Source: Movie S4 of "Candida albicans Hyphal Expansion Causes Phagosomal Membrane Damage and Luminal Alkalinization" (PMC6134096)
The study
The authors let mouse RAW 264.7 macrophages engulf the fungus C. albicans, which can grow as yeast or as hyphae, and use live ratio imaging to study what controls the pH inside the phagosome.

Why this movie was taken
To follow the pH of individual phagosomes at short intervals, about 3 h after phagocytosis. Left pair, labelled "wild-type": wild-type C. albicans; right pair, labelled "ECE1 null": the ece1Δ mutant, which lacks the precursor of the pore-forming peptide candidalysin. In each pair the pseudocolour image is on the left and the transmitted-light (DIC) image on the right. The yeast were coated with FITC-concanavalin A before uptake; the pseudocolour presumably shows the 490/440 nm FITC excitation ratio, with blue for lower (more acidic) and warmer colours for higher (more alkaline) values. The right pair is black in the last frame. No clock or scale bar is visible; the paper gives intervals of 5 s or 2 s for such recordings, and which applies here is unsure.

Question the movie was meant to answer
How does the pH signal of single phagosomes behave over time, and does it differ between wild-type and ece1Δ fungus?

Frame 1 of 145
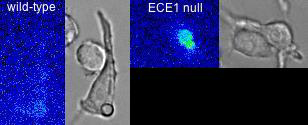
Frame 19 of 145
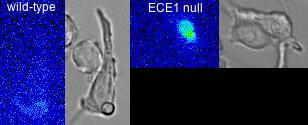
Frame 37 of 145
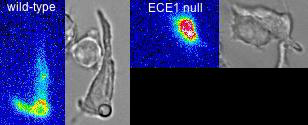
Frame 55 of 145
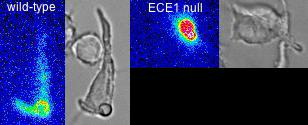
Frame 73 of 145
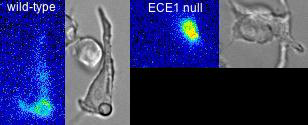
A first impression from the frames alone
Quiet period, then evenly spaced alkaline jumps, like a relaxation oscillator. Seen: no jump for 34 frames, then onsets near frames 35, 51, 68, 87 and 104 (16–19 frames apart) before the break in the view. From the first jump on, the troughs show a slightly clearer yeast and arm than before it. Inference: the first breach may move the phagosome into an excitable state in which strain, osmotic swelling or a calcium-driven repair cycle sets a refractory time. Independent random tears would be expected to give more scattered intervals, but five events cannot exclude chance.

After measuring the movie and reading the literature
Evenly spaced pH flashes in one fungus-containing phagosome
In one macrophage compartment holding a growing Candida hypha, acidity was stable and then collapsed and recovered five times about every 17 frames, but the rhythm rests on four intervals, broke up after a cut in the movie, and was found in none of three other phagosomes that flashed more than once, so it may be chance.

The claim kept is narrow: in 1 phagosome, 5 large pH flashes were nearly evenly spaced. The test that would show a clock, interval timing across many phagosomes, cannot be run here, and the smaller replication tests came out against it or were uninformative.

A macrophage has engulfed Candida, and a hypha has grown out of it. The FITC display reports how acidic the compartment is. The signal around the mother yeast is flat for 34 frames, then jumps and recovers five times, at frames 35, 51, 68, 87 and 103/104. The first reader saw this correctly. The jumps do not follow DIC sharpness or brightness. Yeast and side arm rise first; the far hypha follows by 0.3-1.8 frames. The yeast stays slightly raised between jumps, while arm and hypha nearly return to baseline.

Is it an oscillator? Memoryless tearing rarely gives such even spacing (p=0.0004); with a dead time of 8-12 frames p is 0.002-0.05. Measured recovery takes 6-7 frames, so dead time alone does not fully explain it, but choosing one cell of ten after seeing it would raise p=0.002 to 0.02. Against a clock, evenness depends on the threshold: counting smaller rises moves CV from 0.07 to 0.33-0.36. After frame 113 the view jumps, unknown time is lost, and the later onsets fit the earlier period at no phase (p=0.86).

Of 4 phagosomes followed at short intervals that rose more than once, only this one is even. The ece1-null panel has onsets at 29, 80 and 97 (CV 0.71). GPN-swollen S2 has two rises, too few to judge. Fig 6A shows six flashes that no constant period fits as consecutive events, though hidden flashes could rescue one.

The source paper already reports repeated flashes, up to six, citing this movie, and proposes tears and repair. Fig 6B is too coarse to show this rhythm. The nearest other work describes repeated calcium flashes in candidalysin-injured epithelial cells and calcium-driven lysosome insertion at phagosomes; neither gives a regular period in the passages read. Only the spacing and raised trough are left as new.

My judgement: repeated breach and resealing with a recovery time, about 67%; a genuine set cycle in this phagosome, about 20%. Seen are the jumps, their order and spacing; tearing, resealing, calcium and strain are untested.

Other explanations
1. True relaxation or excitable cycle with a set refractory time, about 20%, for 1 phagosome only. For: CV 0.07; lag-17 and lag-35 autocorrelation; raised yeast troughs; partial rises before the 68 and 87 jumps. Against: threshold-dependent; post-break onsets off-phase (p=0.86); mutant panel CV 0.71; Fig 6A bounds (35-75, 35-90, 105-215, 95-190, 110-195 s) fit no constant period unless flashes are hidden between panels, when periods of 40-72.5 s are possible. Mechanism untested.
2. Pure memoryless tearing with no dead time, about 5%. Against: p=0.0004, or 0.004 as the pick of 10.
3. Imaging cycle (focus, lamp, stage), about 4%. Against; hypha lags yeast; jumps confined to the fungus. A cycle altering only the FITC channels is not excluded.
4. Display or non-pH change (e.g. 490 nm intensity rather than ratio), about 4%. The halo-like look leaves the quantity uncertain; Fig 6A labels a similar display 490/440.

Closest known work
Nearest: PMC6134096, the source paper (opened): same movie, repeated flashes, tear-and-repair idea. Left as new: only the near-even spacing of 5 events after a quiet phase and the raised yeast trough, in 1 phagosome.
PMC8755444 (opened passages): candidalysin causes repeated cytosolic calcium flashes (up to five in 15 min) in epithelial cells, ended by bleb/ESCRT repair; same logic of recurrent breach and repair, but plasma membrane, toxin-driven, calcium readout; no regular interval in the passages read.
PMC7713255 (opened passages): stretch-induced release of phagosomal calcium drives lysosome insertion that preserves the phagosome; possible feedback, no rhythm in passages read.
PMC6199499 (opened passages): commentary on the source paper; no spacing mentioned.
PMC10581180 (opened passages): Cx43 and hyphal folding in RAW cells; no flashes in passages read.
Six searches returned no title or abstract reporting evenly spaced phagosomal pH flashes.

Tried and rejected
Focus, brightness and stage cycles as cause: no correlation, no onset-locked DIC change. Shared timing with mutant panel: none (r=-0.09). Carrying the rhythm past frame 113: onsets off-phase, Rayleigh p=0.86. Replication in the mutant panel: CV 0.71. Replication in Fig 6A: no constant period for consecutive events; possible only with hidden events. Replication in S2: only two rises. Lower thresholds: even spacing lost, CV 0.33-0.36. Recovery time as long as 10-14 frames to explain the evenness away: measured recovery is only 6-7 frames, so dead time alone does not fully explain it.

